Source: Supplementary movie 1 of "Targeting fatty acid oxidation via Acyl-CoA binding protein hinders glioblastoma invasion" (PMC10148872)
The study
The authors lower the level of Acyl-CoA Binding Protein (ACBP), a small cytosolic protein that binds fatty acyl-CoAs, in human glioblastoma cells and test what this does to the cells' behaviour in culture and in mouse xenografts.

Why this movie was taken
It is the control condition of a scratch assay. LN229 human glioblastoma cells, grown in serum, were transfected with control (non-targeting) siRNA. At confluency, day 6 after transfection by the movie legend, a 200 µl pipette tip was drawn across the layer to make an empty area. Nuclei are stained with Hoechst 33342 (shown in grey/white); cell bodies are not labelled. Single panel, time-lapse on a Zeiss Axio Observer. The legend states one image every 10 min for 10 h; the file has 77 frames, which does not match exactly, so the time per frame is uncertain. No clock or scale bar is visible in the first and last frames. A companion movie shows cells given ACBP-targeting siRNA.

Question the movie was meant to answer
How do the control cells at the border of the empty area behave over the hours after the scratch?

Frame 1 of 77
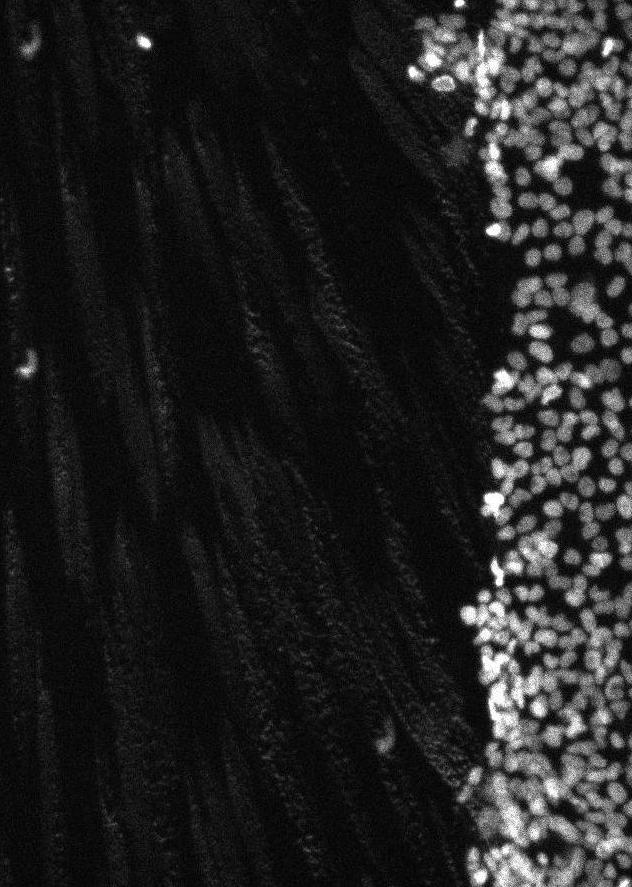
LN229 cells are human glioblastoma cells that adhere to the coverslip, and here Hoechst, bound to DNA, reports only their nuclei, so protrusions, cell borders and the true front of the cytoplasm go unseen. At confluency each cell is hemmed in by neighbours. In scratch assays generally, losing neighbours on one side lets border cells polarise: Rac- and Cdc42-driven actin pushes a lamellipodium into the space, integrin adhesions give grip, and myosin II pulls the nucleus along behind. Glioma cells can migrate singly or as collective strands (PMC10937189), so it is open whether they will leave one by one or as a sheet. This control, with ACBP at its normal level, sets the baseline for how far and in what manner the border cells advance; serum also allows division, which can add cells to the front.

The layer has just been wounded and the cells have not yet visibly invaded. Nuclei are densely packed, overlapping in places, up to a fairly abrupt border, with almost none beyond it. Very bright, compact or elongated nuclei along that border, and a clump jutting out near its upper end, are probably cells crushed, killed or pushed together by the tip. The few isolated bright bodies in the gap are probably left-behind cells or debris, and the faint streaks perhaps residue dragged along the coverslip.

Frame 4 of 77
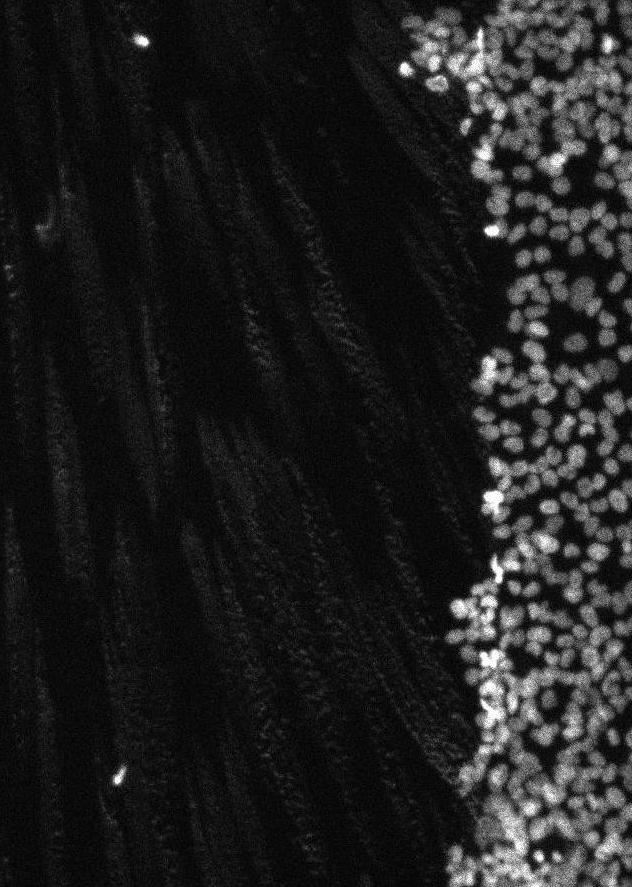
The surviving border cells have started to move into the empty space, probably within about half an hour. Nuclei along much of the edge have shifted outward by up to one nuclear diameter, most clearly halfway down the border and in the lower half, where single nuclei now stand ahead of the border and the piled-up rim is loosening into separate nuclei. Such a quick start suggests that cells there are re-spreading and extending lamellipodia onto the bare coverslip, though relaxation of a layer squeezed by the tip could contribute. The response is uneven within each stretch: nuclei at the rim of the upper clump, and the outermost ones in the recess below it, each gain about half a diameter, while most of those just behind them barely move.

Several very bright, compact or elongated bodies at the border stay put as neighbours move past, which supports their being crushed or dead cells. Most isolated bodies in the gap vanish or reappear elsewhere from frame to frame, so they are probably floating dead cells or debris rather than attached survivors; the one near the upper end that stays may be attached.

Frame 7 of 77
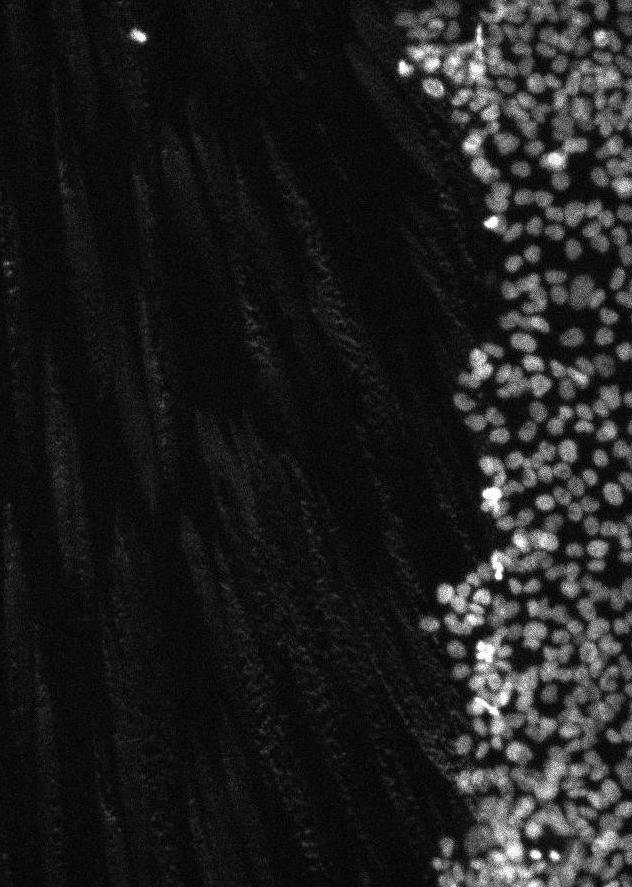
The border cells keep crawling outward, and the advance is concentrated in a few places. In the lower half, the foremost nucleus moves about one and a half nuclear diameters, in similar steps from frame to frame, and now stands clear of its neighbours, while those behind spread apart and follow. Such steady progress favours active migration over elastic relaxation of a squeezed layer, which should slow down. The cell's unseen lamellipodium is probably gripping bare coverslip ahead while myosin contraction draws its nucleus along. The opening spaces fit loose cell contacts, with a leader loosely followed rather than a tight sheet.

Cells halfway down the border and at its lower end also gain ground, and the outermost nuclei of the recess crawl on by another half diameter. Those behind them and most of the upper clump barely advance. The clump's early shift may therefore have been partly re-spreading. The compact bright bodies still hardly move, so live cells pass them and the edge becomes more uneven.

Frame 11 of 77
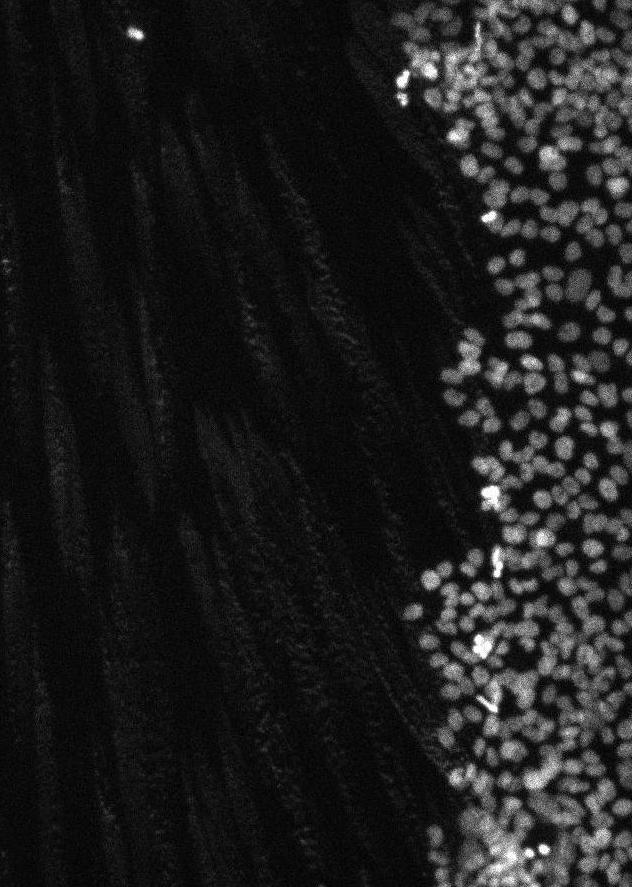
The advance is now broadening from a few leading cells to much of the border. In the lower half, the foremost nucleus slows, then makes most of its roughly one-diameter move in the last step, so its crawling is not as steady as it first looked. This fits a cycle in which a lamellipodium extends and grips before myosin draws the nucleus forward, though neither is visible here. Cells just behind gain as much or more and narrow its lead, so they probably crawl on their own rather than being towed.

The outermost nuclei of the recess continue at much their earlier pace and gain almost one diameter, and nuclei just below the upper clump gain half to three-quarters, while recess nuclei behind them still hardly move. Position at the free edge therefore seems to matter more than which stretch of border a cell belongs to. The clump's outer rim still hardly moves. At its tip, one very bright, compact nucleus gives way to separate, unequal bright pieces, probably the chromatin of a dying cell fragmenting; a division is less likely but not excluded.

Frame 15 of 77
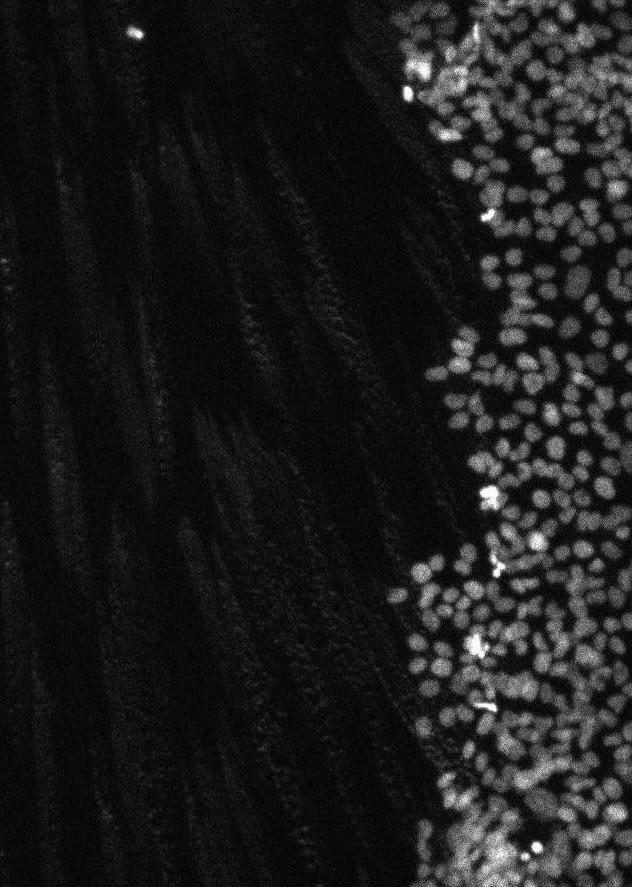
The border cells keep crawling outward, each at its own pace. In the lower half, the foremost nucleus moves a little over one diameter in fairly even steps. It keeps an oblique course throughout, partly along the edge and partly into the empty space, so this cell holds one direction rather than heading straight out. Just behind it, nuclei gain only about half a diameter and its lead widens again, while one farther down the border gains more than a diameter. Halfway down the edge another nucleus now stands out as a local leader, and outermost cells in the recess still advance.

Dark spaces widen between nuclei behind this front, so the advance is at least partly crowded cells spreading out; no clear division is seen. The bright bodies are not fully fixed: one drifts outward by a fraction of a diameter and a rod-like one turns, probably pushed or dragged by live neighbours. At the clump's tip, the smaller bright piece swings around the larger and is gone before the interval ends, while the larger draws into a single compact body. Loss of one piece favours a fragment shed by a dead cell over dividing daughters.

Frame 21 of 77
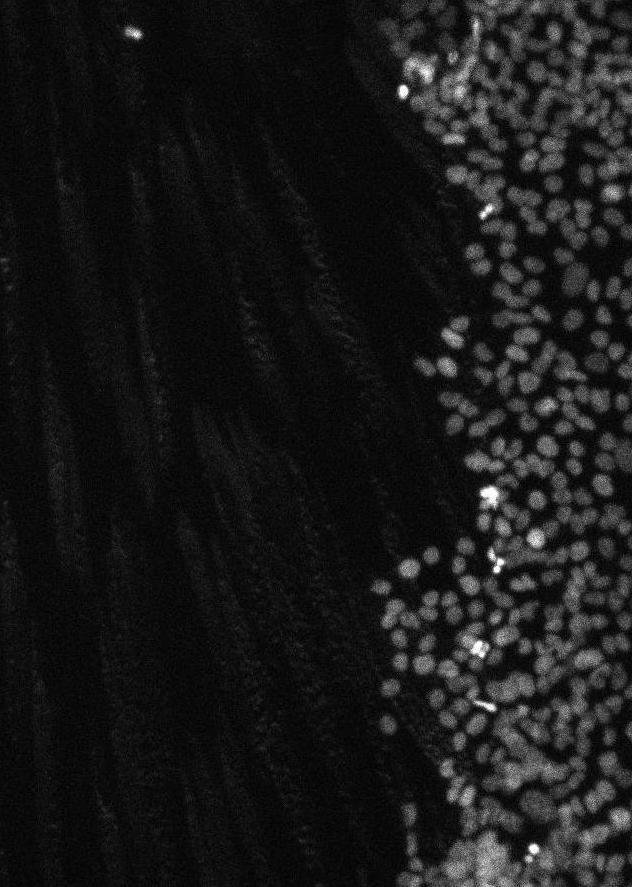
The leading role in the lower half is passing to cells farther down the border. Two nuclei there gain about two nuclear diameters and now stand nearly level with the foremost nucleus, which moves about one. The lower of the two barely moves at first, then takes ever longer steps until it stands alone on bare coverslip. That delay and acceleration suggest a cell polarising late, then gripping and contracting freely once clear of its neighbours; pushing from behind is less likely because empty space opens at its rear. Leadership therefore looks temporary, not tied to a fixed cell type.

Nuclei halfway down the edge, in the recess and at the lower end gain roughly half to three-quarters of a diameter. The upper clump's outer nuclei, previously slow, also creep outward while its compact bright body lags.

Behind the lower front, a large bright mass shrinks into several lobes, probably dead-cell chromatin breaking up or clumped corpses separating.

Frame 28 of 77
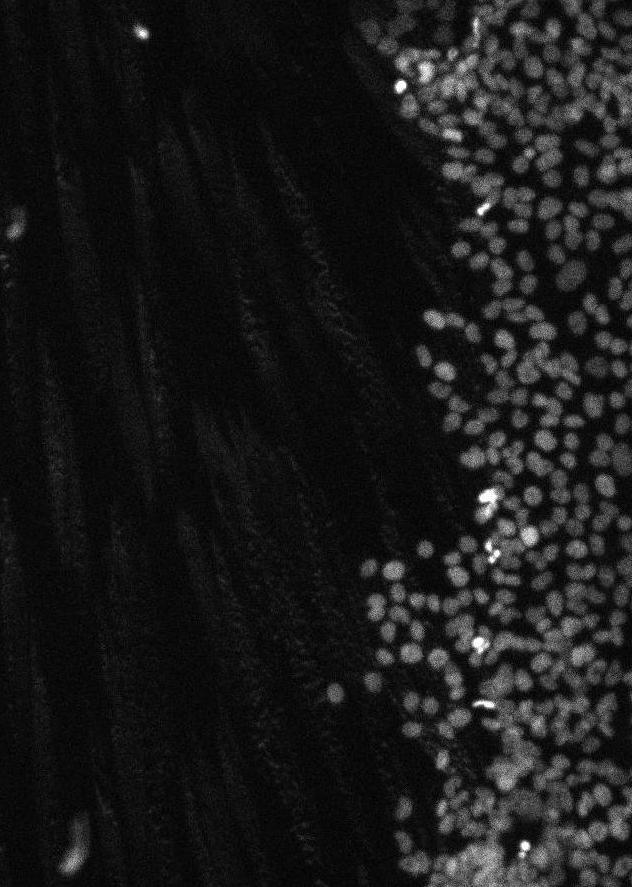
The lower leader now breaks away in a burst, becoming the foremost cell. Its nucleus barely moves for the first half of the interval, then covers about one nuclear diameter in each of two successive frames before slowing and turning along the edge. The earlier acceleration was therefore not a lasting change in pace. This stop-and-go pattern fits slow protrusion and adhesion followed by rear release and actomyosin contraction, all unseen here.

Two nuclei well behind it gain one to two diameters, mostly before the burst, while open space still separates them from the leader. They are thus probably crawling themselves rather than being towed. The previous leader and its neighbours gain only about one diameter. Halfway down the edge, two closely paired nuclei separate as one moves outward, and the recess advances by over half a diameter, so the border continues to loosen into individually paced cells.

The lobed bright mass stays behind as live nuclei advance around it, further supporting its being dead material.

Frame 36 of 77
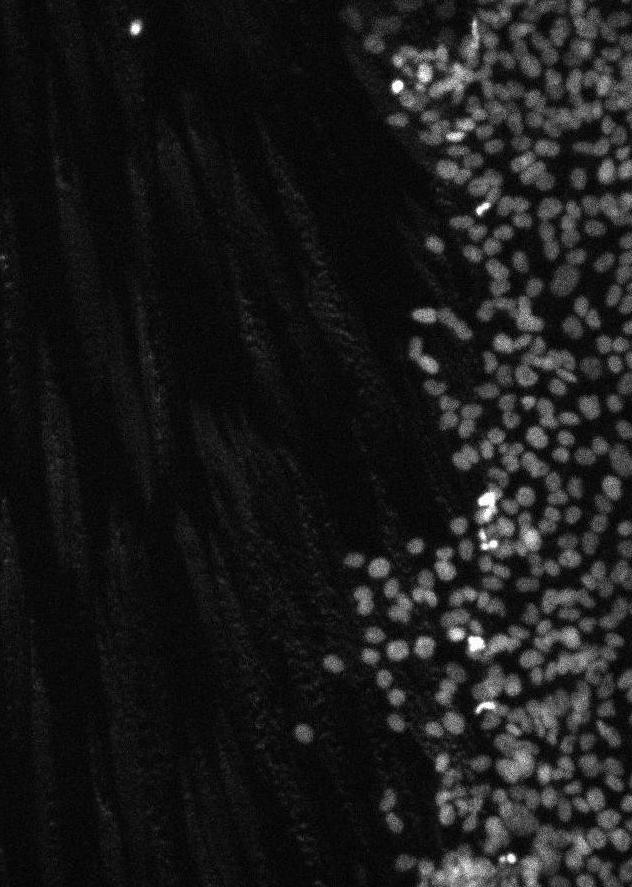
The lower leader makes another stop-and-go excursion onto bare coverslip, and a second cell now sets off on its own course. The leader's nucleus travels about three nuclear diameters, obliquely along the wound edge: it starts slowly, covers roughly one diameter in its fastest single-frame step, then stalls by the end. The repeated surge fits a recurring cycle of protrusion, adhesion and rear release, unseen here. The nearest nucleus behind it barely moves at first, then advances about two and a half diameters more directly into the gap, so the space between the two nearly doubles. Their different directions and timing argue against one towing the other.

Former leaders gain slightly less than a diameter, and cells halfway down the edge gain about half. In the recess, one nucleus pulls more than a diameter clear of its neighbours, showing that local leaders also arise there. No clear division is seen, so migration still explains the advance best.

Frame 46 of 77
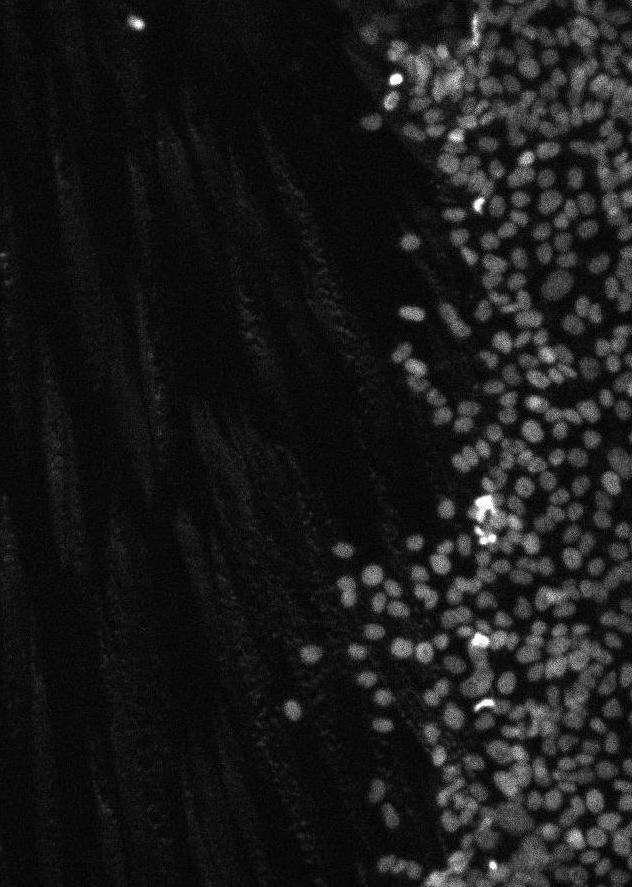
The lower leader has lost much of its pace and outward bias, while the cell behind it keeps crawling into open space and closes in. The leader's nucleus creeps slightly, stalls through the middle of the interval, then resumes, covering almost one and a half nuclear diameters in all, mostly along the wound edge. The second cell's nucleus goes about as far but more evenly and more directly outward, so the two end closer together. In many mesenchymal cells, contact with neighbours restricts protrusion to the free side (PMC4509518); a cell that has left them behind probably wanders more, though local substrate differences could also steer it.

Elsewhere the advance broadens. The lone nucleus in the recess moves out by more than a diameter, and so does one at the lower rim of the upper clump, where cells had been slow; the compact bright body nearby hardly moves. Former leaders gain less than a diameter. No clear division is seen, so the front is still advancing mainly by individual migration.

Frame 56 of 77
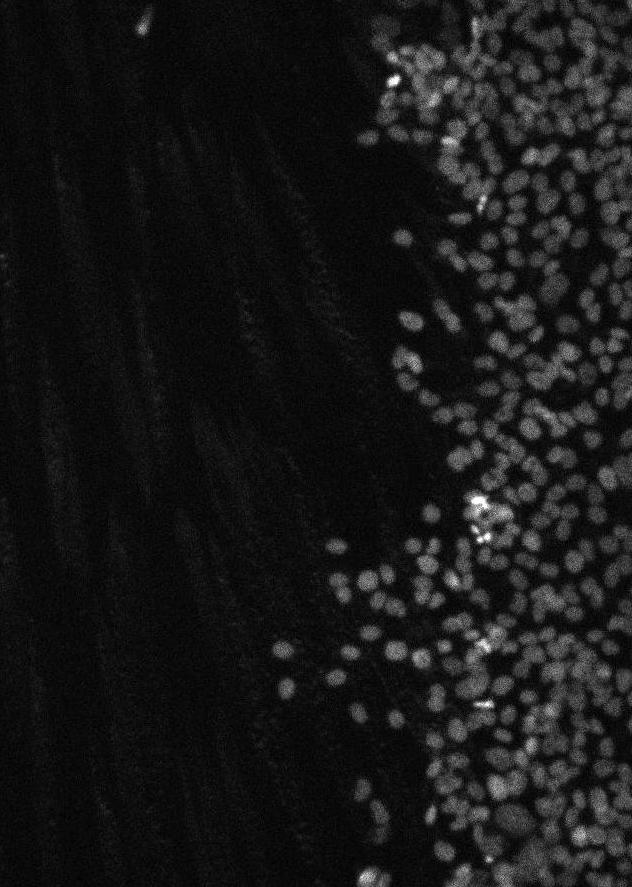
The advance has slowed to about half its former pace and nearly stopped along the upper and middle border, while loose cells at the lower front still move and the lower pair swap roles. The second cell crawls outward by just over one and a half nuclear diameters, mostly in the middle of the interval before stalling. It draws level with the old leader, which sits almost still, then moves along the edge toward it, bringing their nuclei to about two diameters apart. The leader's drift strengthens the idea that a cell clear of its neighbours loses its outward bias; attraction between the two is possible but untested.

Behind them, two nuclei each gain more than a diameter toward the gap while a neighbour turns back toward the layer by about as much, so these cells choose direction individually. Former leaders and the lone recess nucleus gain under half a diameter, and cells halfway down the edge mostly hold position. As these cells have room ahead, lack of space cannot explain the slowing; perhaps they are pausing between protrusions, or crowding from behind has eased. No clear division is seen.

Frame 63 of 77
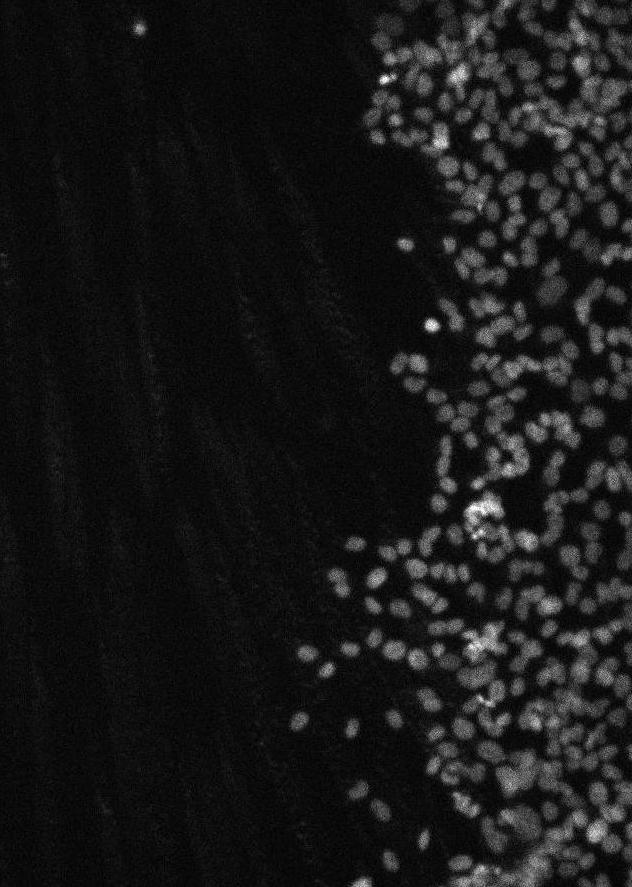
The front has gone from stalling to partly retreating, while the layer behind it opens up. The nuclei of the lower pair, both foremost, turn back: one moves over a diameter toward the layer, and the other slides about two along the wound edge, so they separate again, arguing against lasting attraction between them. The most advanced nucleus of the older leading group also withdraws by about a diameter. The residue streaks stay put, so this is cell movement rather than drift of the coverslip.

Late in the interval, nuclei in the layer line up in curved rows around widening empty patches, notably beside the bright dead material at the old border just above the lower front. Their cells are probably contracting or losing grip and gathering on neighbours; overcrowding or light stress on Hoechst-loaded DNA could cause this, but neither is tested.

In the last step, an isolated border nucleus nearly halfway down abruptly becomes small, round and very bright. Its area halves while its total Hoechst signal, about twice that of typical lone nuclei nearby, does not change. The chromatin has therefore condensed in a cell that probably carries replicated DNA, which suits mitotic entry, though early apoptosis remains possible.

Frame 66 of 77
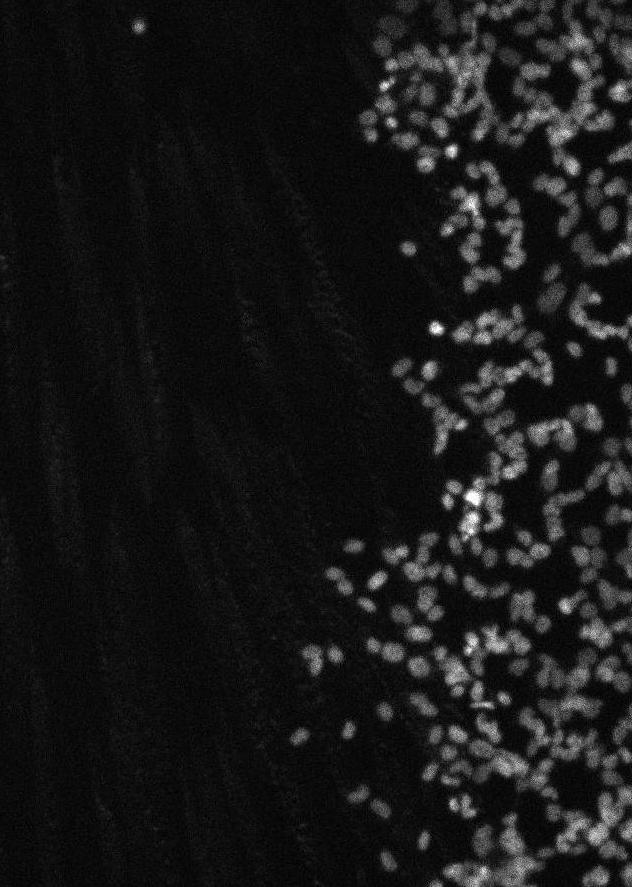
The layer behind the wound is now pulling itself apart, while the border cells mostly hold their ground. From frame to frame, nuclei there draw into tight strings and clusters as the patches between them enlarge and merge, roughly tripling the empty area, and new ones open behind the upper clump. The scattered front nuclei mostly shift by less than a diameter; three gather into a close group. Detachment of the layer as one sheet is therefore unlikely. Instead, cell-cell adhesions probably hold while actomyosin tension overcomes weakening substrate grip, much as a film breaks into strands; dying cells or light stress could contribute. The earlier idea of uniformly loose contacts needs tempering. Lone front nuclei have also begun to shrink, by about a tenth in area over these frames, so the change is not confined to cells under tension from neighbours.

The bright dead material above the lower front draws into a few compact pieces, and the diffuse lower mass gives way to smaller nuclear clusters, so part of it was probably piled-up cells.

The condensed border nucleus stays compact, briefly oblong, with its total Hoechst signal unchanged and no separating daughters. Mitosis held before anaphase and apoptosis without fragmentation both still fit.

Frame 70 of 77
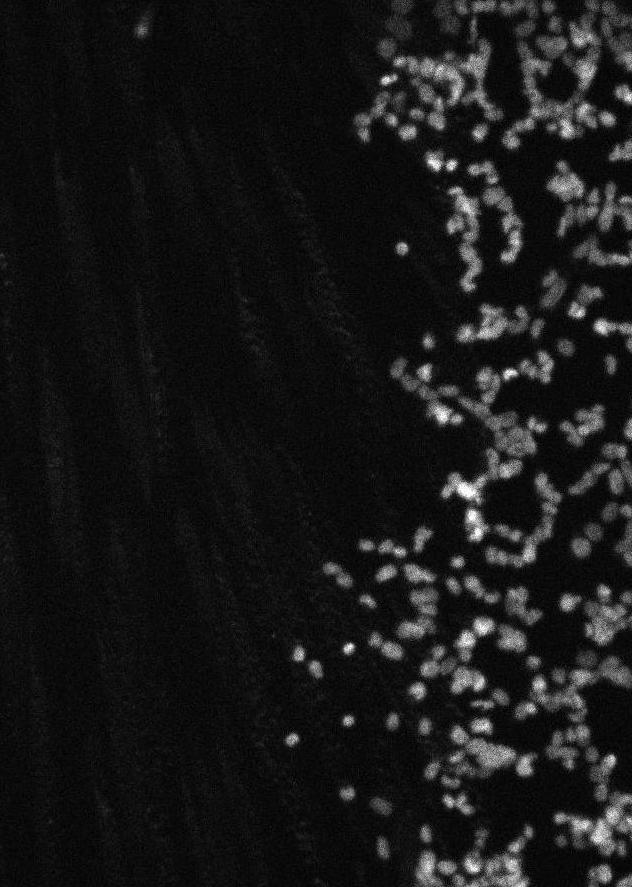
The isolated front cells now shrink fastest, while the layer continues gathering into strands and clumps. Most nuclei standing alone in the gap become smaller, rounder and brighter with little net travel; one of the former trio, which has backed away from the other two, is strikingly compact by the end. Their area falls by about a further seventh of its starting value, yet total Hoechst signal hardly changes, so the same DNA is packed more tightly rather than taking up more dye. Because these cells have few or no close neighbours, being pulled by the layer cannot fully explain their change. The cells are probably rounding up as actomyosin contraction outweighs substrate grip, losing volume, or condensing chromatin as they begin to die. A shared stress, such as light on Hoechst-loaded DNA or deteriorating medium, is plausible but untested.

Within the layer, most rearrangement comes early, then slows: nuclei ring an enlarged empty patch beside the bright dead material above the lower front, suggesting that cohesion persists as tension eases.

In the last step the condensed border nucleus shifts outward and along the edge by nearly a diameter and loses about half its signal while becoming smaller, with no daughter or fragment visible beside it. Decondensation should enlarge it, so it has more likely lifted partly out of focus or lost chromatin; which fate led there stays open.

